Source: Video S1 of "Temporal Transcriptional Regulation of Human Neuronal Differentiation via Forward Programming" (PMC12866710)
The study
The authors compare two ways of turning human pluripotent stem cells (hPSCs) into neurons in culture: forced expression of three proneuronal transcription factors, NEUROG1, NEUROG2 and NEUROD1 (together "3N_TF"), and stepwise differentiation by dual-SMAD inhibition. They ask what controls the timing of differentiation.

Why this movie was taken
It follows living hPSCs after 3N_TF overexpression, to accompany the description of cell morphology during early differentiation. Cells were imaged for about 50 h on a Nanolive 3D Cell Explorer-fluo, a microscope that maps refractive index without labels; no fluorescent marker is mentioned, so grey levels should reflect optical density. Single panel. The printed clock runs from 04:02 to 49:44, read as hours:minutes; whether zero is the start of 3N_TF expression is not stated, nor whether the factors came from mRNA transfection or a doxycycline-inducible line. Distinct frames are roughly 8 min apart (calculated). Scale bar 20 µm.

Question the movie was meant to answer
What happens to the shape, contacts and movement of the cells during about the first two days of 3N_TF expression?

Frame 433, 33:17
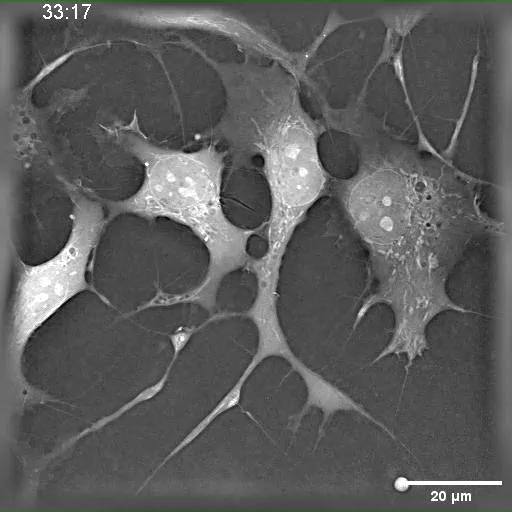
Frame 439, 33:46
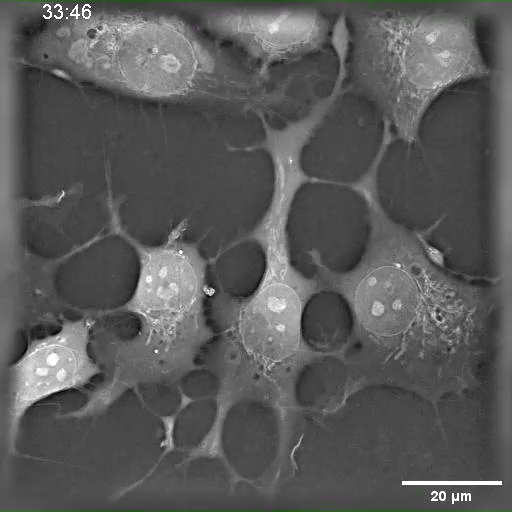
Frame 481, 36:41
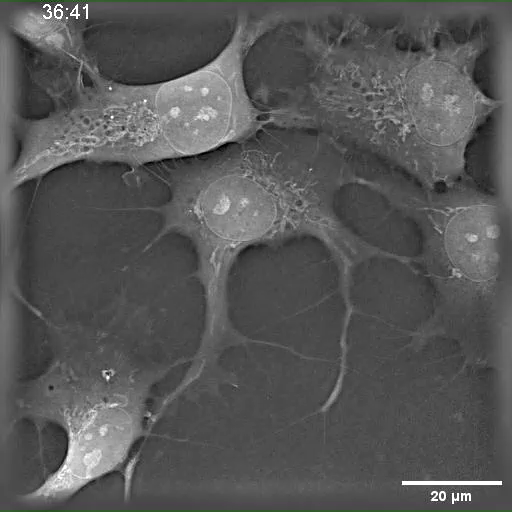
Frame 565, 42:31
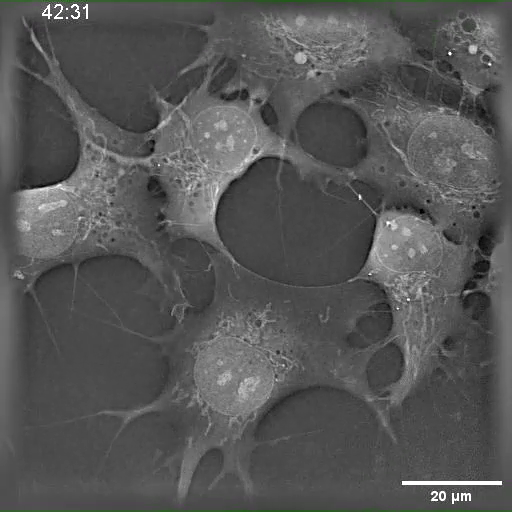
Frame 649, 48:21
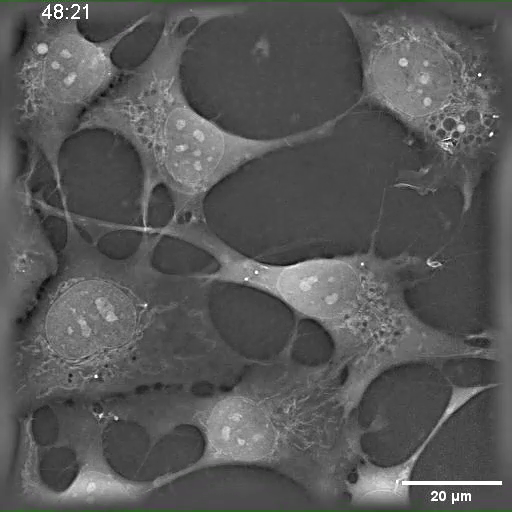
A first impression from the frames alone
A long process survives mitosis as a thread, and one daughter rebuilds a spindle shape along it. Frames: at 39:11 this cell has a long, tapering arm. At 40:26 it is a dense, rounded body moored by a thin fibre. By 41:07 to 41:41 one daughter is a long spindle lying along that fibre, while its sister stays short and compact. Known: rounded cells keep retraction fibres, and in other work elongated cells can keep protrusions through mitosis and divide with unequal outcomes. Inference: neuron-like shape could pass through division as a physical template. Sisters would then differ in shape at birth, without any difference in proneural factor level. The background does not predict this, and it would confound shape-based scoring of early differentiation. A similar re-extension along a thread near 45:17 at the field edge supports it.

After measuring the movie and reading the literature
Dividing cell's daughter respreads along a mooring thread
Cells being turned into neurons can round up to divide while tied down by a thin thread, and in all four cases that could be followed the daughter next to the thread first stretched out along it, but in the cell that prompted this report the thread was not the long arm the cell had before, and its sisters' difference faded within about an hour.

The claim was that a long arm survives division as a thread and is rebuilt as one daughter's spindle. In the cell named, the first step fails.

The 39:11 arm runs down-left to a neighbour at a bearing of 250 falling to 228 degrees; the thread seen in mitosis lies at 169-174 degrees. The arm vanishes between 40:01 and 40:09, its contrast falling from 16-26 grey levels to about 2. About 60% of the thread's later track was then still covered by the cell body, which moved about 30 um to the right. So the thread was drawn out of the left flank, like a retraction fibre, possibly with help from a neighbour that its far end meets.

The second step is real. The cell cleaves at 40:51-40:59 and the left daughter lies along the thread as a spindle about 31 by 8 um, beside a compact sister. The contrast is short-lived: within about an hour the first is many-sided and the second has its own long process.

Other divisions show both sides. Of at least eight found by eye, five had an arm or tapered end that could be followed into rounding: it persisted in four and was lost in one, the flagged cell. Where a daughter could also be followed, arm, thread and daughter process lined up in two of three (18:28 and 44:27). Daughters beside a long thread became spindles along it in four of four; those with no visible thread in one of five. These nine daughters were scored unblinded and by eye, sisters are not independent, and angles were measured in two cells only. After 18:28 the sister difference was still visible over an hour later, so its duration varies.

What causes the spreading is untested: no fibre was cut, there is no membrane, tubulin or fate marker, and no uninduced control.

This is close to known biology. Respreading along retraction fibres as a memory of shape is stated in PMC7614879. Human radial glia keep a thinned, beaded fibre that thickens again on one daughter, while neuroepithelial cells retract theirs (PMC5290330). Protrusions kept through unequal division are in PMC7619237. The source-paper passages and Figures 1, 3 and 6 do not treat it; Figures S2-S3 were not available.

Conclusion: a known behaviour in a new culture, useful as a caution that shape just after division need not report fate. An inherited neuronal template is not shown.

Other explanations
1. Neighbour's process, or a mixed contact thread (40:26). For: a neighbour's tip touches this flank at 38:37-39:11, a bright thickening moves along the thread toward the mitotic cell, and the far end runs into a cell by 41:57. Against: the thread leaves the tapering left pole directly at 40:09-40:17. Part of its length about 40%; all about 12%.
2. The 39:11 arm itself becomes the thread. Against: wrong bearing, lost by 40:09; would need a 60 deg swing in 8 min. About 5% for this cell. For the 44:27 cell about 85%, for 18:28 about 65% (a tapered end rather than a distinct arm; debris and defocus).
3. Lasting inherited neuronal shape or fate. Against: difference gone or reversed in about an hour at 40:26. For: after 18:28 the thread-side daughter is still narrow and its sister compact at 20:04-20:13, over an hour after cleavage. No fate marker. About 8%.
4. Elongation independent of any fibre, for example a gap or neighbours. For: 08:01 right daughter, 1 of 5. About 15% as sole explanation at 41:07.

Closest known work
Nearest: PMC7614879 (opened by passages). It states that retraction fibres give a memory of interphase shape and that daughters respread along them to the mother's footprint (MCF10A cells, citing earlier work). Same mechanism; different cells, no neuronal induction.
PMC5290330 (opened): human neuroepithelial cells retract their basal process in mitosis (40 of 40) and regrow new ones, often elsewhere; radial glia, also in iPSC organoids, keep a fibre that thins, shows varicosities, rethickens and stays with one daughter. Same: thin beaded thread refilled on one daughter. Different: tissue or organoid, not flat 3N_TF culture.
PMC7619237 (opened): elongated endothelial and mesenchymal-like cells keep protrusions in mitosis and divide unequally, with effects on fate. Different: our cells round up, and no fate or lasting difference is shown.
PMC6597755 and PMC7521479 (abstracts only): retraction fibres and spindle orientation. PMC5304326 (abstract only): mRNA induction of neurons.
Left as new: only the setting, i.e. the same behaviour in hPSCs during the first two days of 3N_TF expression.

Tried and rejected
First old-arm test with a full-length path failed: the path search wandered onto bright structures and the empty-field null (up to 24.3) was as high as the signal. Repeated on the lower segment; its shifted null boxes still caught other structures (best medians 9-17), so only the before/after fall and the thread positive control are used. Thread contrast was low or negative at frame 539 (-1.7), where the thread is dark and faint. In the 44:27 cell frame 591 also gave a negative mean contrast, and frame 589 gave bearing 139 deg rather than 154-157. Daughter masks break down after frame 551. Dust-mark template tracking was too weak to quote. Roundness detectors flagged many interphase cells, so the division count rests on eye. 11:48, 22:38 and 29:02 could not be scored for daughters (off field, overlap, or view jump between 29:52 and 30:00). No shift-corrected kymograph of the thickening was made. A search for mitosis during neurogenin induction found nothing closer.

